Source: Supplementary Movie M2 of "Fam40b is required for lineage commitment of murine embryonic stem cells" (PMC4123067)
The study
The authors stably express a short hairpin RNA against Fam40b in mouse CGR8 embryonic stem cells, let the cells differentiate as embryoid bodies (EBs) by the hanging drop method, and test what Fam40b does in differentiation, including formation of cardiomyocytes.

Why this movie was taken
It is the knockdown half of a pair; Movie M1 shows a control EB. It shows a 12-day EB derived from Fam40b knockdown cells. EBs were kept in suspension with shaking and checked for beating areas ("cardiomyocyte foci") from day 7 on an inverted phase contrast microscope (Zeiss Axiovert25) with a Sony DFW-X700 camera. The movie is a single greyscale transmitted-light panel, with no fluorescent marker shown. The large round object in the centre is the EB. The frames carry no clock or scale bar, and frame interval, duration and scale are not stated. The small dark arrow-like mark at the left edge of the first frame is not explained.

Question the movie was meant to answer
Is there any spontaneous contraction in this EB, and if so, where and how regularly?

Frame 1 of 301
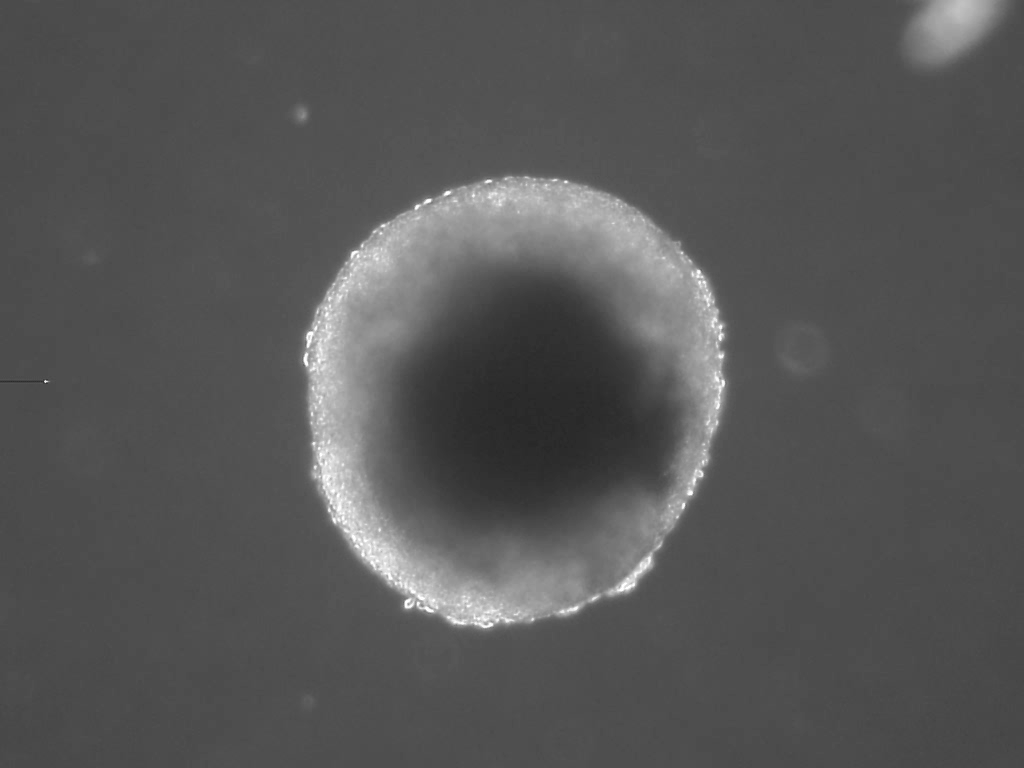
This embryoid body is a ball of mouse embryonic stem cell descendants that, after 12 days of differentiation, would normally contain derivatives of several germ layers. In other mouse EBs, mesoderm-derived cardiomyocytes have usually begun beating by this age: pacemaker-like cells depolarise spontaneously, gap junctions spread the action potential, and calcium entry and release drive sarcomere shortening, so a focus tugs rhythmically on the tissue around it. Here the cells carry a hairpin against Fam40b (STRIP2), known from other work as a component of STRIPAK phosphatase–kinase scaffolds, and the question is whether they still build such a focus.

The EB is now a cohesive, nearly spherical aggregate, held together by cell adhesion, with a sharp outline and only a few rounded cells protruding or loosely attached at its surface. Its periphery transmits light and looks finely granular, whereas the off-centre core is opaque, probably because tissue there is thick and dense; dead cells in a poorly oxygenated interior could contribute, but transmitted light cannot tell. No feature identifies cardiomyocytes, and a single frame cannot show beating. A focus should reveal itself as repeated, local displacement of the rim or core margin that recoils, unlike drift, which would carry the whole EB together.

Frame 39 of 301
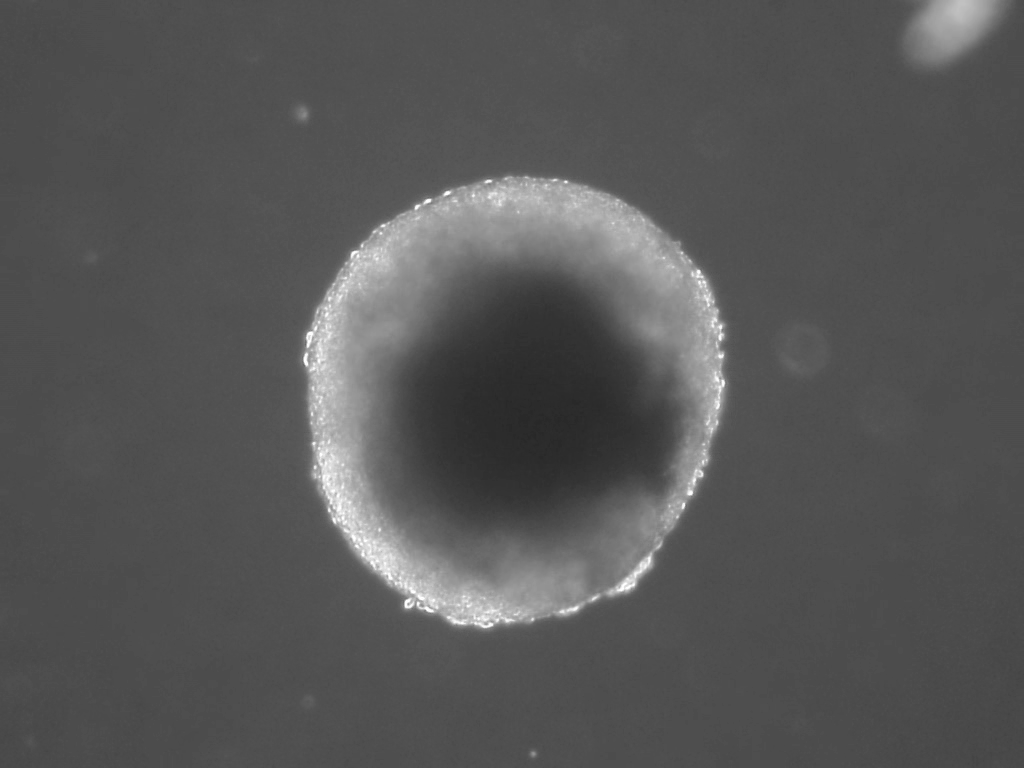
The EB shows no contraction over this interval: in every frame its outline, the surface-attached cells and the irregular margin of the opaque core keep their positions, with no local inward pull or recoil. A small particle drifts into view in the medium, so the recording is running and the stillness belongs to the tissue.

If cardiomyocytes were firing together here, their shortening should drag on neighbours through cell junctions and matrix. The control EB filmed for the same study shows what that looks like: it contracts every 17–22 frames, each beat lasts three or four frames, and its margin is displaced by roughly 1% of its width. Two beats at that pace would fit into this interval, and none occurs at the rim or core edge. The simplest reading is that this EB has no active focus large enough to deform it, which would fit poor cardiomyocyte formation after Fam40b knockdown. Cardiomyocytes could still be present but electrically quiet, uncoupled, or too weak to move the tissue, and with an unknown frame interval a long pause between beats also remains possible.

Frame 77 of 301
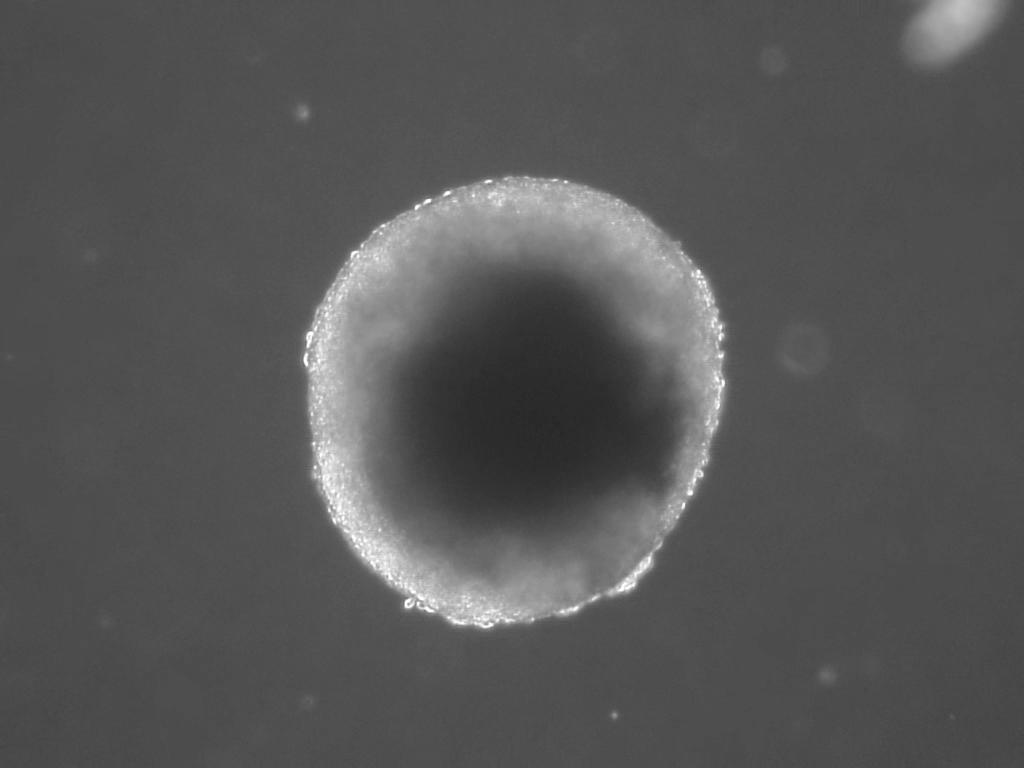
The EB again shows no contraction. Its outline, the rounded cells along its surface and the irregular edge of the opaque core stay in place in every frame, with no dimpling or recoil.

In the surrounding medium, out-of-focus debris emerges from beyond the rim, so it is passing the EB at another depth, and moves away in one direction at a nearly even pace, as does a small particle farther off. That steadiness says little about the tissue: beside the beating control EB, particles also drift on without reversing at each contraction. The EB does not follow this drift, probably because it has settled on the dish, so whole-body movement is not masking a local twitch.

Stillness over a second interval, long enough for about two beats at the control's pace, makes a tissue-deforming focus less likely. It cannot separate failed cardiomyocyte formation from cells that are present but quiet or too weak to deform the EB.

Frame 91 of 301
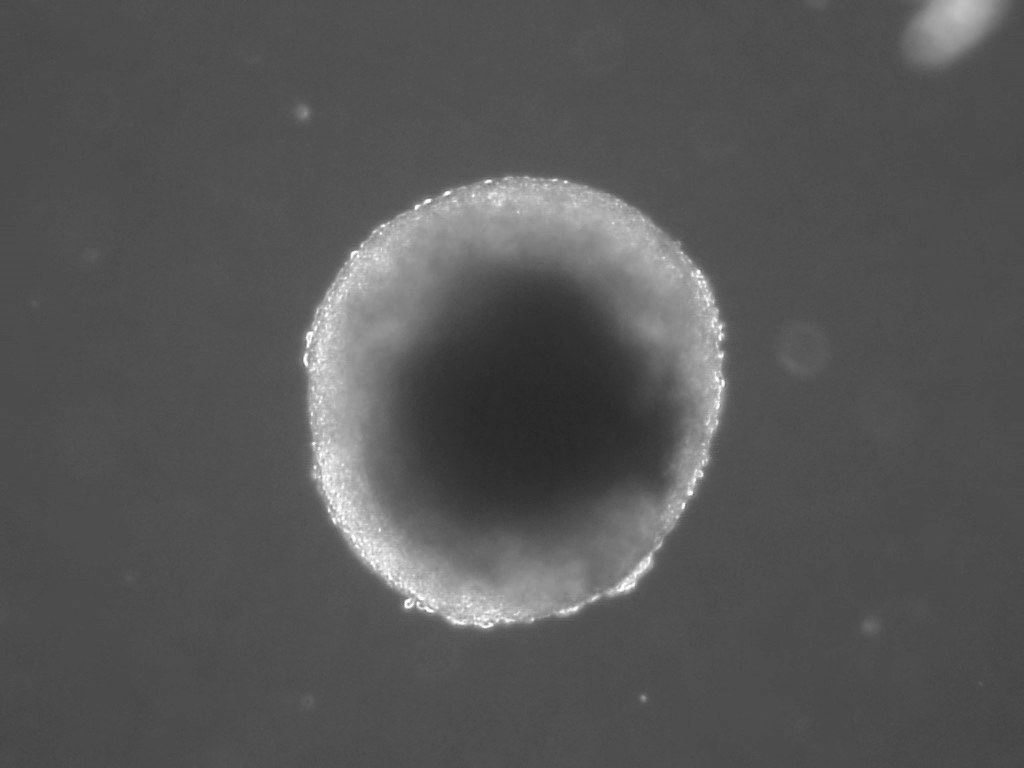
The EB remains mechanically quiet. The surface-attached cells, the rim beside the opaque core and the core's irregular margin hold their positions in every frame, with no local shortening or recoil. A twitch as short as the control EB's beats, which last three or four frames, would have shown; a pause longer than this short interval, itself less than one control cycle, could still escape.

Particles in the medium keep moving past the EB, each in a steady direction without reversal and at differing speeds. That fits slow bulk flow at several depths, perhaps left over from handling or driven by warming.

The cells therefore show no coordinated contraction strong enough to deform the EB here. This remains consistent with impaired cardiomyocyte formation after Fam40b knockdown, but the movie cannot tell absent cardiomyocytes from silent or weak ones.

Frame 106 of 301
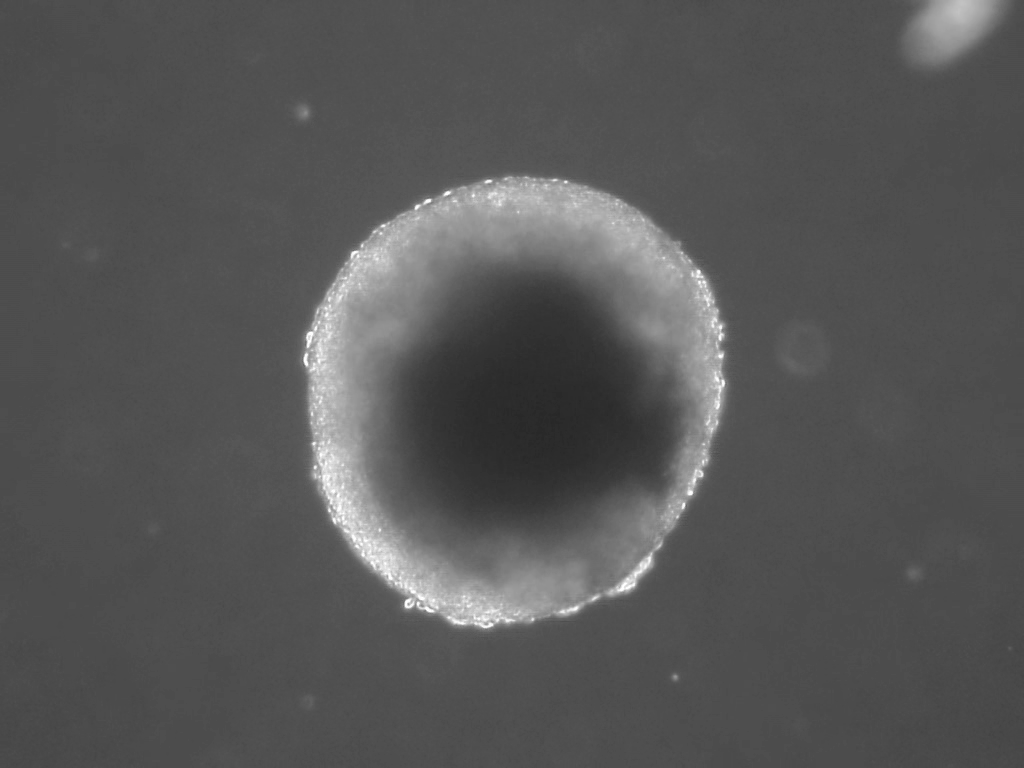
The EB still does not contract. The cells along its rim, the clump attached at its lower edge and the margin of the opaque core keep their places in every frame, with no local pull or recoil. The outline does not slowly shrink or spread either, so neither twitching nor sustained tightening of the tissue is visible.

Particles on opposite sides of the EB drift the same general way at steady paces, which points to bulk flow unrelated to the tissue. It is not further evidence of stillness, because the medium beside a beating control EB drifts almost as smoothly.

This quiet stretch is shorter than one beat cycle of the control, so alone it means little, but added to the earlier ones it makes regular, tissue-deforming beating less likely. That fits a lack of functional cardiomyocyte foci after Fam40b knockdown, but does not show whether cardiomyocytes never formed or are simply silent or weak.

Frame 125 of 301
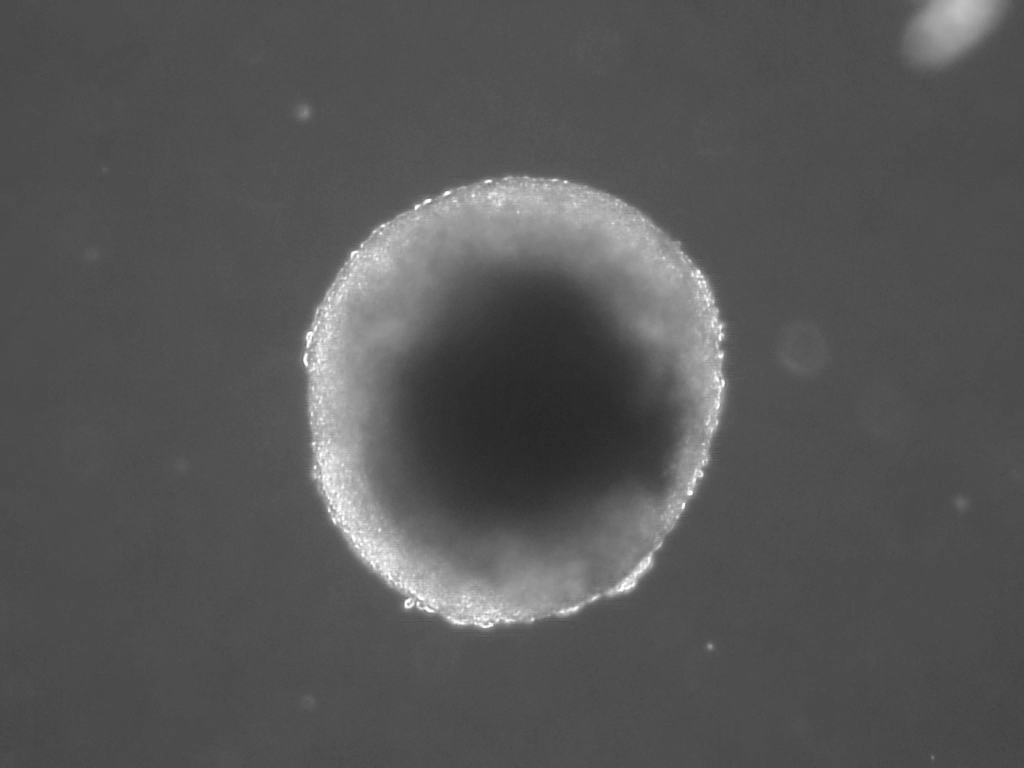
The EB again shows no contraction. Its rim cells, the small clump at its lower edge and the notched margin of the opaque core stay in place in every frame, while particles in the medium continue along steady paths.

This interval is about as long as one full beat cycle of the control EB, which contracts every 17–22 frames, so a focus beating at that rate should have shortened the tissue here about once. Stillness therefore argues against regular, tissue-deforming beating. Pacemaker activity alone would not be visible: cells might depolarise yet fail to recruit enough coupled, sarcomere-bearing neighbours to move the EB. Loss of Fam40b could act before that point, by limiting cardiomyocyte formation, or at it, by impairing function; this movie cannot distinguish them.

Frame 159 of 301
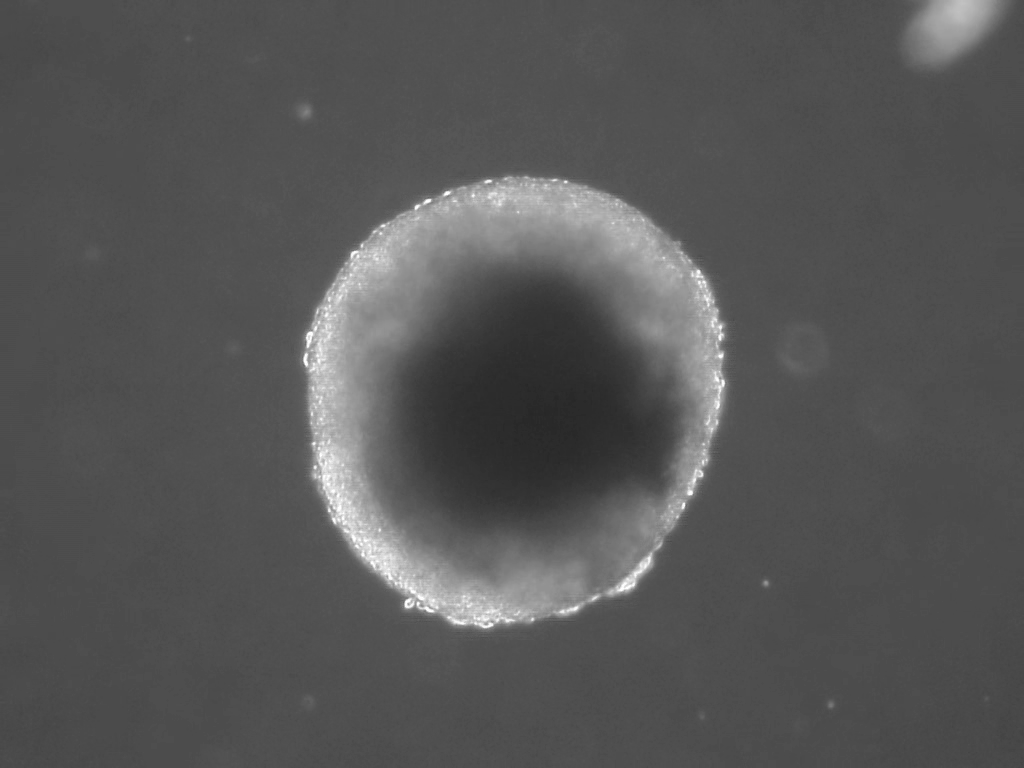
The EB stays mechanically quiet through the midpoint of the movie. The surface cells, the small clump on its lower edge and the notched margin of the opaque core hold their positions in every frame, with no local shortening or recoil. A small particle in the medium close to the lower flank advances in nearly even steps, carried by a flow that the tissue does not drive.

About two beats at the control EB's pace would fit into this stretch, and none appears. The tissue has not gradually tightened or relaxed either: its outline encloses the same area as before. Its resting shape is probably maintained by steady cell adhesion and cortical tension, which need no cardiomyocyte activity. The lack of beating still fits a shortage of functional foci after Fam40b knockdown, without showing whether cardiomyocytes are missing or merely inactive.

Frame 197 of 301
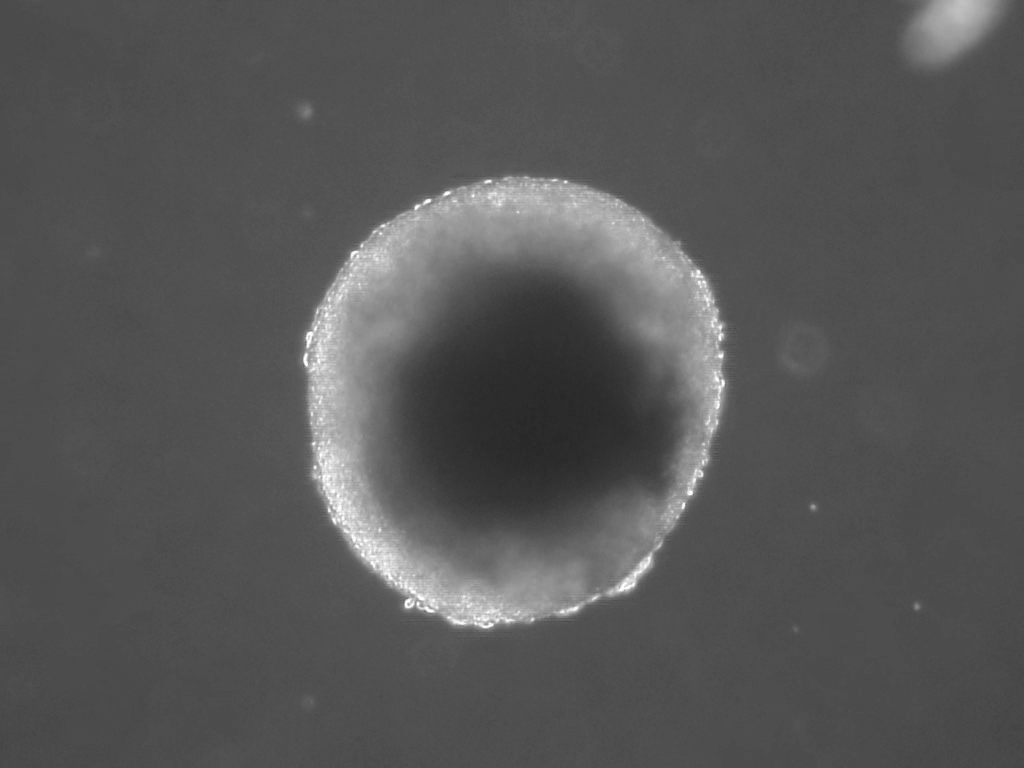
The EB remains mechanically silent: its rim cells, attached clump and opaque-core margin hold their positions in every frame, with no local shortening or recoil. Nearly two-thirds of the way through the movie, no focus has switched on after a quiet spell; the EB has now been still for the time of about ten control beats, so a long pause between bursts becomes less likely.

Particles on both sides of the EB drift the same general way in nearly even steps, and the one closest to its lower flank moves more slowly than two farther out, about 2.4 against 3.4 pixels per frame. Drag from a stationary tissue surface could slow the nearby fluid, but a difference in depth could do the same.

The result still fits a lack of functional cardiomyocyte foci after knockdown. Whether mesoderm cells failed to become cardiomyocytes, or cardiomyocytes formed but do not contract effectively, would need cardiac markers or calcium recording.

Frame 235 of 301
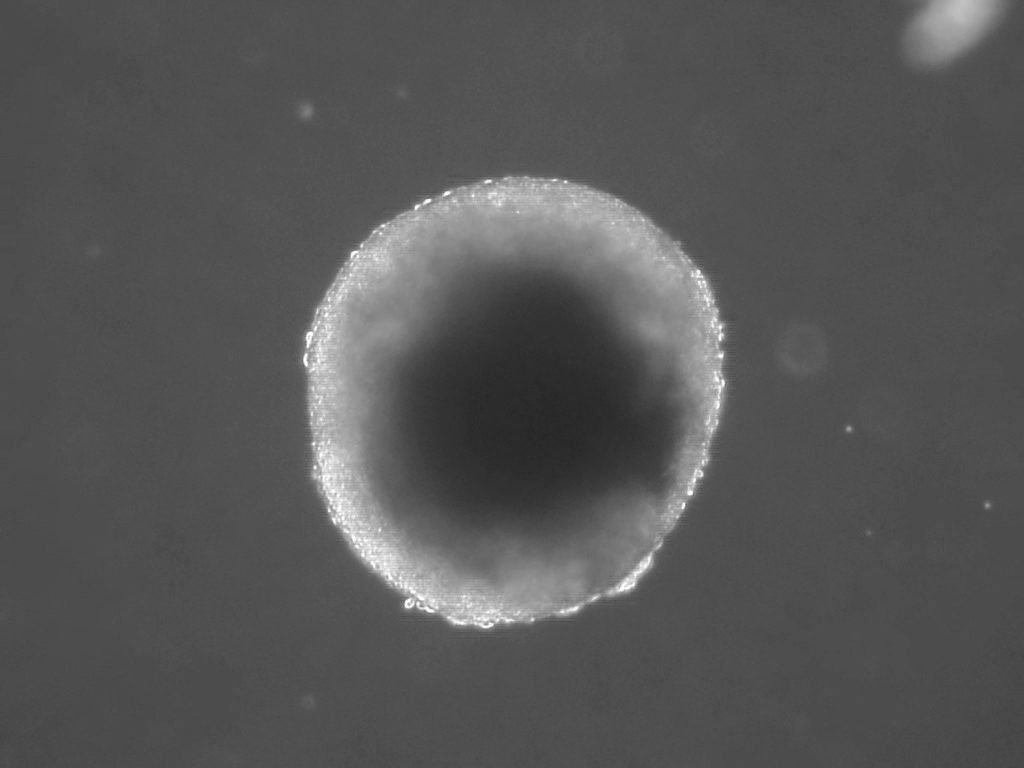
The EB still does not contract. Its rim cells, attached clump and opaque-core margin stay in place in every frame, with no local shortening or recoil, which argues against both rhythmic beating and an isolated twitch strong enough to move the tissue.

The drifting particles weaken one of my earlier suggestions. The one nearest the lower flank still lags behind those farther out, but a faint particle passing close to the opposite, upper flank moves faster than any of these, at nearly twice the speed of the first. Slowing by drag at the tissue surface therefore no longer explains the speeds well, and differences in depth within a slow bulk flow are more likely.

Fam40b-depleted cells have thus formed a cohesive aggregate whose adhesion keeps its shape, but without visible coordinated contraction. Whether cardiomyocytes are missing or only inactive remains open.

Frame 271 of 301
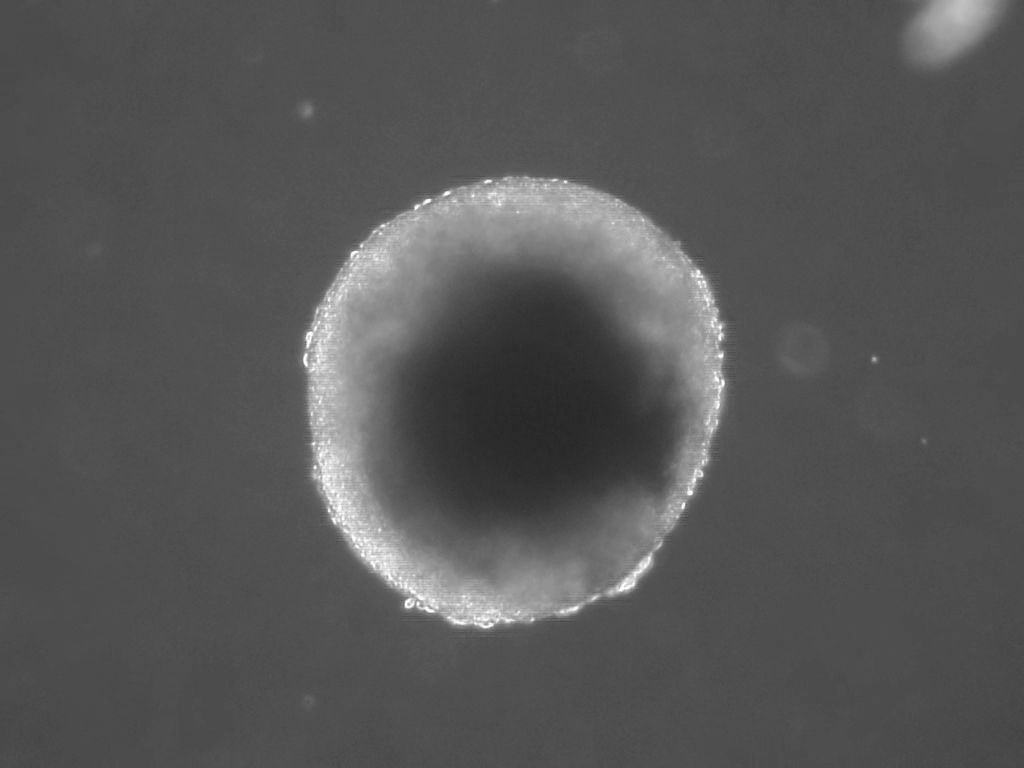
The EB remains uncontracted. The rounded cells along its rim, the small clump on its lower edge and the notched margin of the opaque core hold their positions in every frame, without local shortening or recoil. In the medium beside it, the particle near the flank advances in almost equal steps along a nearly straight path, and a fainter one farther out moves faster but just as steadily, as expected of bulk flow.

A beat can hide from comparisons six frames apart, because the control EB's contractions last only three or four frames. Following every frame closes that gap: about two control cycles pass here without even a single twitch.

The knockdown EB therefore shows no sign of beating. Because a control EB does beat, the contrast is compatible with impaired cardiomyocyte formation, but one motionless EB cannot establish it without counts across many EBs and cardiac markers.

